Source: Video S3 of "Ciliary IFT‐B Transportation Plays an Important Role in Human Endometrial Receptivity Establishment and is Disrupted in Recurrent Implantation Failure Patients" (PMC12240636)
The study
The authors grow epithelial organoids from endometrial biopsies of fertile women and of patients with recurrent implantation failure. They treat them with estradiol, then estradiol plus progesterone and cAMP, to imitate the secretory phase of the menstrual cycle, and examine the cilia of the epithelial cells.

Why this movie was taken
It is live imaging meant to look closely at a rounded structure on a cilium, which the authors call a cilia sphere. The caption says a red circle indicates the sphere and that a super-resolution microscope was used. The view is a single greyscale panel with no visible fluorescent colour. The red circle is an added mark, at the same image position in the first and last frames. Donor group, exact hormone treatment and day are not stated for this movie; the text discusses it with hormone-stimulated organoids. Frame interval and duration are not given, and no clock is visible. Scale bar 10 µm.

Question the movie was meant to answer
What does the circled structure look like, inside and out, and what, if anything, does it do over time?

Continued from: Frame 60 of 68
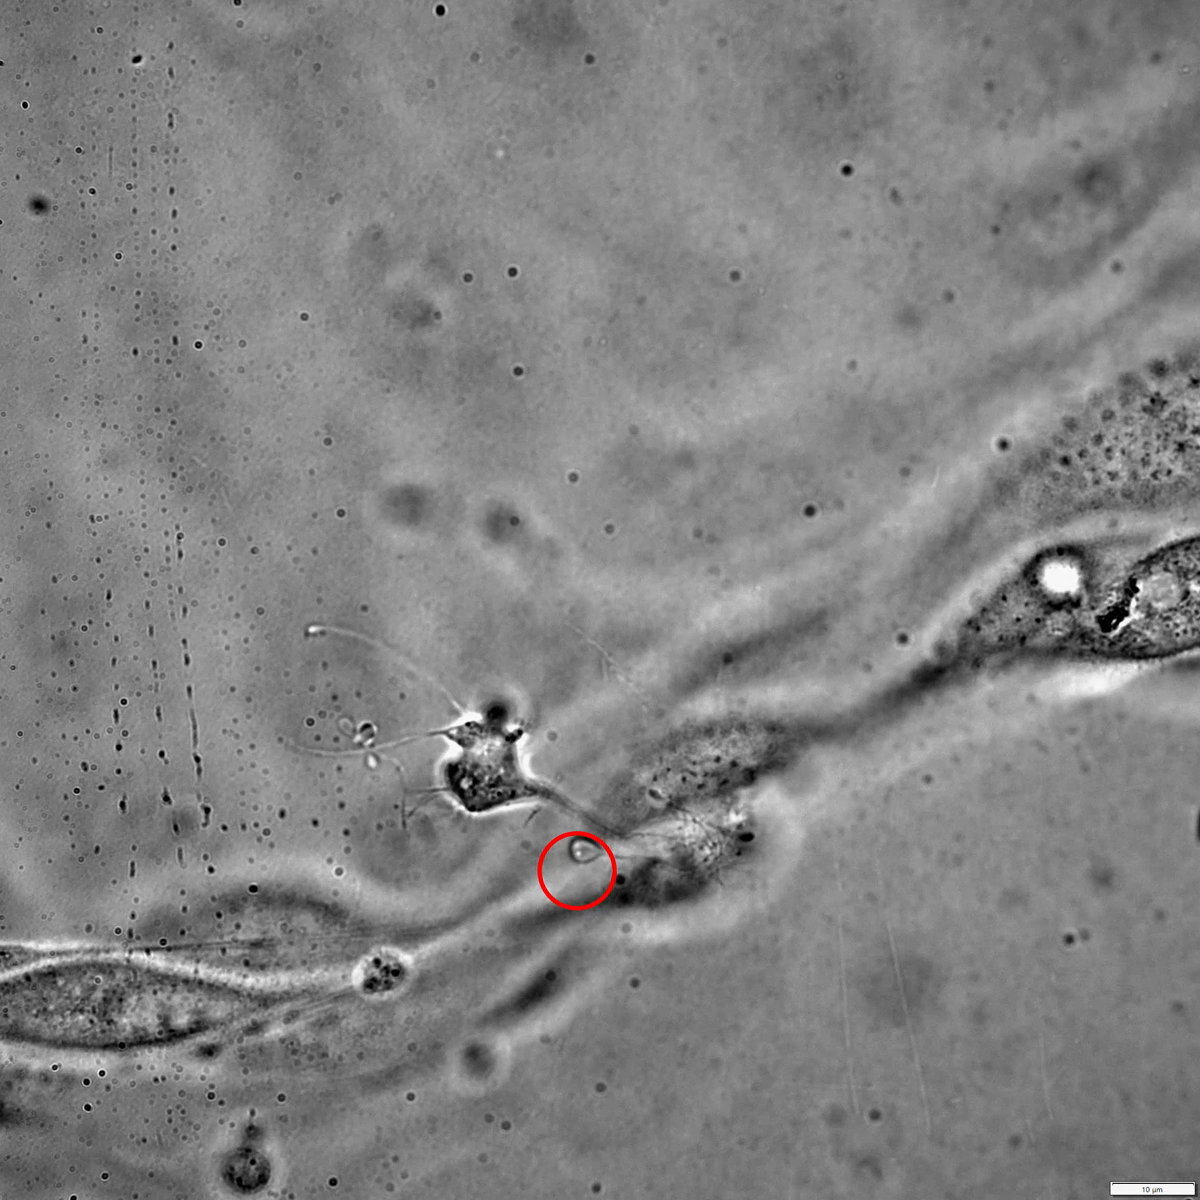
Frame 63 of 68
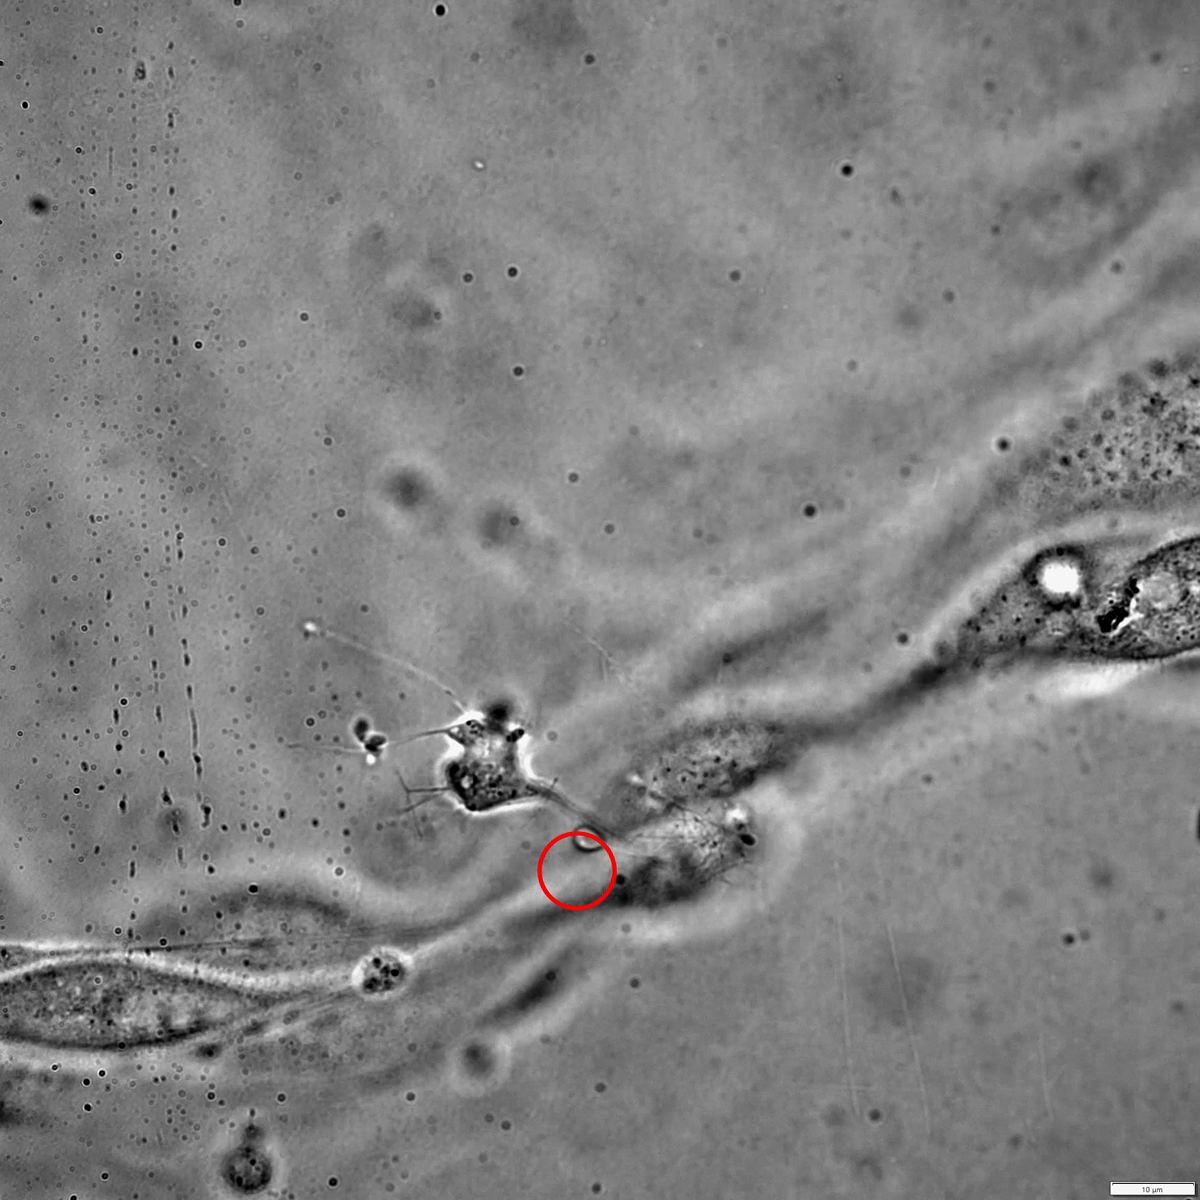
The circled body swings about 1.5 µm back to the small cell's process and settles lengthwise along it by frame 63, close to where it parked around frames 24 to 30. Returning to the same place after a full excursion favours a tether of limited length with a repeatable resting position. The process may act as a stop or a weakly sticky surface, but contact is not resolved. The body flattens from a teardrop to an oval with a dark rim and paler interior. Its length stays near 3 µm, so this again fits turning better than release. A faint line still leads from its tapered end toward the dark swelling, which has itself almost faded from view, so the stalk persists but is partly out of focus. Its granules are hard to make out.

The small cell's cluster turns from thin-walled loops into dark lobes by frame 61 and keeps its place, so its compartments have not dispersed. The thread joining it to the lower process shows at frame 61 but not at frame 63, where only a short fork remains in focus. The cluster's failure to drift means that it is still held, possibly by both extensions. The longest extension straightens and its shaft fades while its tip bead hardly moves.

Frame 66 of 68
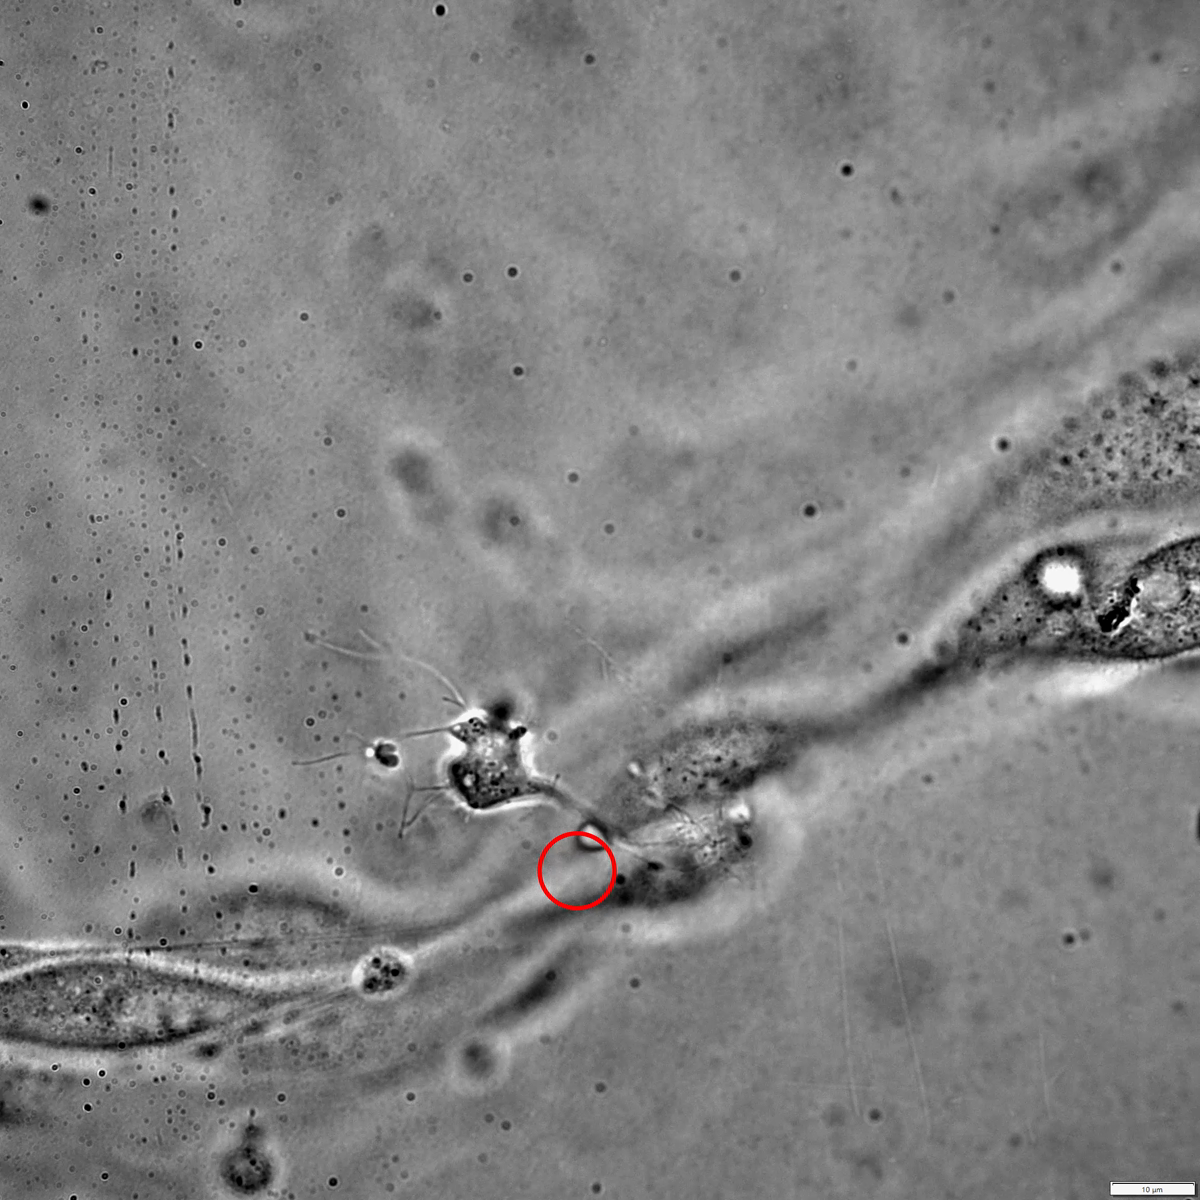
The circled body stays at its resting place beside the small cell's process, ending less than 1 µm from where it was after a brief excursion across the process at frame 65, so the process does not hold it rigidly. Its flattened oval of frames 63 and 64 opens by frame 65 into a rounder, dark-rimmed body with a pale interior, then becomes a blunt wedge by frame 66. A smooth boundary around a pale lumen again fits a membrane compartment with fairly dilute contents. No granule is distinct, and neither rupture nor release is visible. The dark swelling on the tether sharpens again, and by frame 66 a thread runs from it to the body's tapered corner, about 8 µm away, so the body is still anchored to the neighbouring cell. A second fine thread passes the same corner, so the body may touch another process there.

The small cell's cluster swings about 2 µm toward the cell and folds into a compact pair of lobes, still held beside the second extension. The longest extension's tip bead changes from bright to dark while a side branch comes into view, and the lower processes swing downward. These separate motions still look like passive pivoting, with no shared ciliary stroke.

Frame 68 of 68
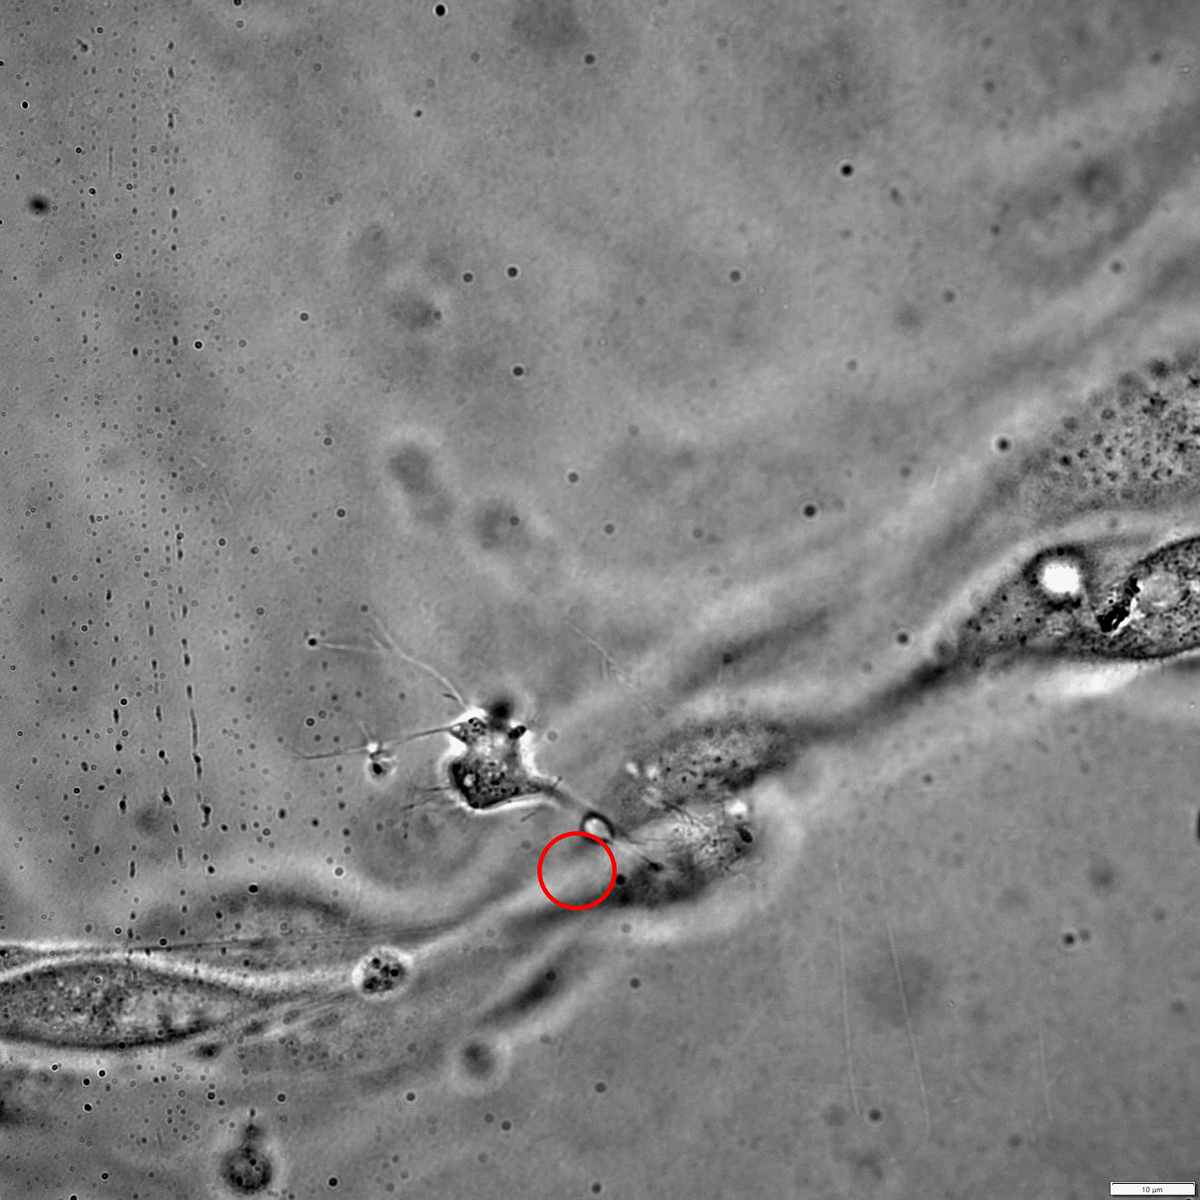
The circled body ends the movie intact and still tethered to the neighbouring cell. It shifts about 1 µm between frames 66 and 67, and frame 68 almost repeats frame 67, so the movie cannot show whether it then stops. Its blunt wedge opens into a dark-rimmed oval, about 3 µm long with a pale interior, overlapping the small cell's process. Overlap in projection does not prove contact or fusion. Of the fine threads beside it, the one that runs to the dark swelling is almost certainly its stalk: the two are still about 8 µm apart, nearly as at the start.

The small cell's cluster unfolds into a bright bead with darker lobes below, without dispersing. Its long lower fork is replaced by short projections near the cell, more likely tilting out of focus than retracting.

Across the movie, the body behaves as a lasting compartment at the end of a long beaded tether, with a pale lumen and one or two granules. It swings and turns without visible growth, rupture or shedding. Similar stalked swellings on the small cell and beside the neighbour, and a stalk of at least 12 µm, leave its ciliary identity unproven, and no regular ciliary stroke is resolved.

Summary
In ciliated epithelium, a cilium's membrane and contents come from the cell body, so a micrometre-wide swelling on one would be a substantial store or a trapped by-product. Here a smooth oval body, about 3 by 2 µm, sits at the free end of a fine, beaded thread from a cell bearing hair-like projections (frame 1). It swings toward a small cell's process by frame 17, rests beside it around frames 24 to 30, returns by frame 43, then swings back and overlaps the process at frame 68, about 5 µm from its start. Throughout, it stays 8 to 9.5 µm from a smaller swelling on the same thread, which moves with it, so the tether holds even when the thread itself is out of focus. The body alternates between dark oval, blurred core (frames 36, 43), faint outline with a granule (frame 53) and bright teardrop (frame 60). Recovery of earlier forms, and a granule that turns from dark to bright, fit turning and height changes of one lasting compartment. Neighbouring extensions pivot out of step while cell bodies hold still, so thermal motion or local flow probably drives the movement. No shared ciliary stroke is seen, although the unknown frame interval could hide one; about one frame in six repeats its neighbour. Real times are unknown.

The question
The movie answers this partly. Outside, the body is smooth and oval to teardrop-shaped, with a tapered stalk at frames 6, 48 and 60. Inside, it shows a pale lumen and one or two granules (frames 6, 17, 52, 59), but phase contrast changes with height, so its density and contents remain uncertain. Over time it swings, turns and repeatedly approaches the neighbouring process (frames 17, 24 to 30, 63 to 68). It shows no clear growth, rupture, release or detachment, and its stalk can still be followed to the dark swelling at frames 66 to 68. Without a ciliary marker, the movie does not establish that the stalk is a cilium.

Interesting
First, the stalk is beaded and at least 12 µm long (frame 13), while endometrial motile cilia are reported as 4 to 8 µm (PMC11639810). Similar stalked swellings occur beside the neighbour (frames 18 to 21), and the small cell's branched extensions carry tip beads and a lobed cluster (frames 17, 43, 60). Migrasomes, which form at tips and junctions of retraction fibres, measure 0.5 to 3 µm and contain smaller vesicles (PMC12408842), so they fit this appearance well. Against that, the study's own live tubulin movie (Video S4) shows a tubulin-positive ring about 2 µm across on a projection a few micrometres long, so rounded ciliary tips may exist in these organoids; the two movies need not show the same structure. Acetylated tubulin and ARL13B staining, with actin and TSPAN4, followed by electron microscopy of the same structures, would separate them.

Second, the body returns to the same process and overlaps it at frame 68. This could be transient adhesion, possibly allowing transfer between cells, or simply the reach of its tether. The return is well supported; contact is not. Fast 3D imaging with differently labelled membranes in the two cells would test contact and transfer.

Third, one or two granules recur inside the body and change position. They could be trapped cargo, inner vesicles or part of a coiled axoneme; I am fairly confident that they are real, because they keep their form across several frames and invert with focus. Volumetric imaging with membrane, tubulin and protein dyes, then tomography, would show what they are.

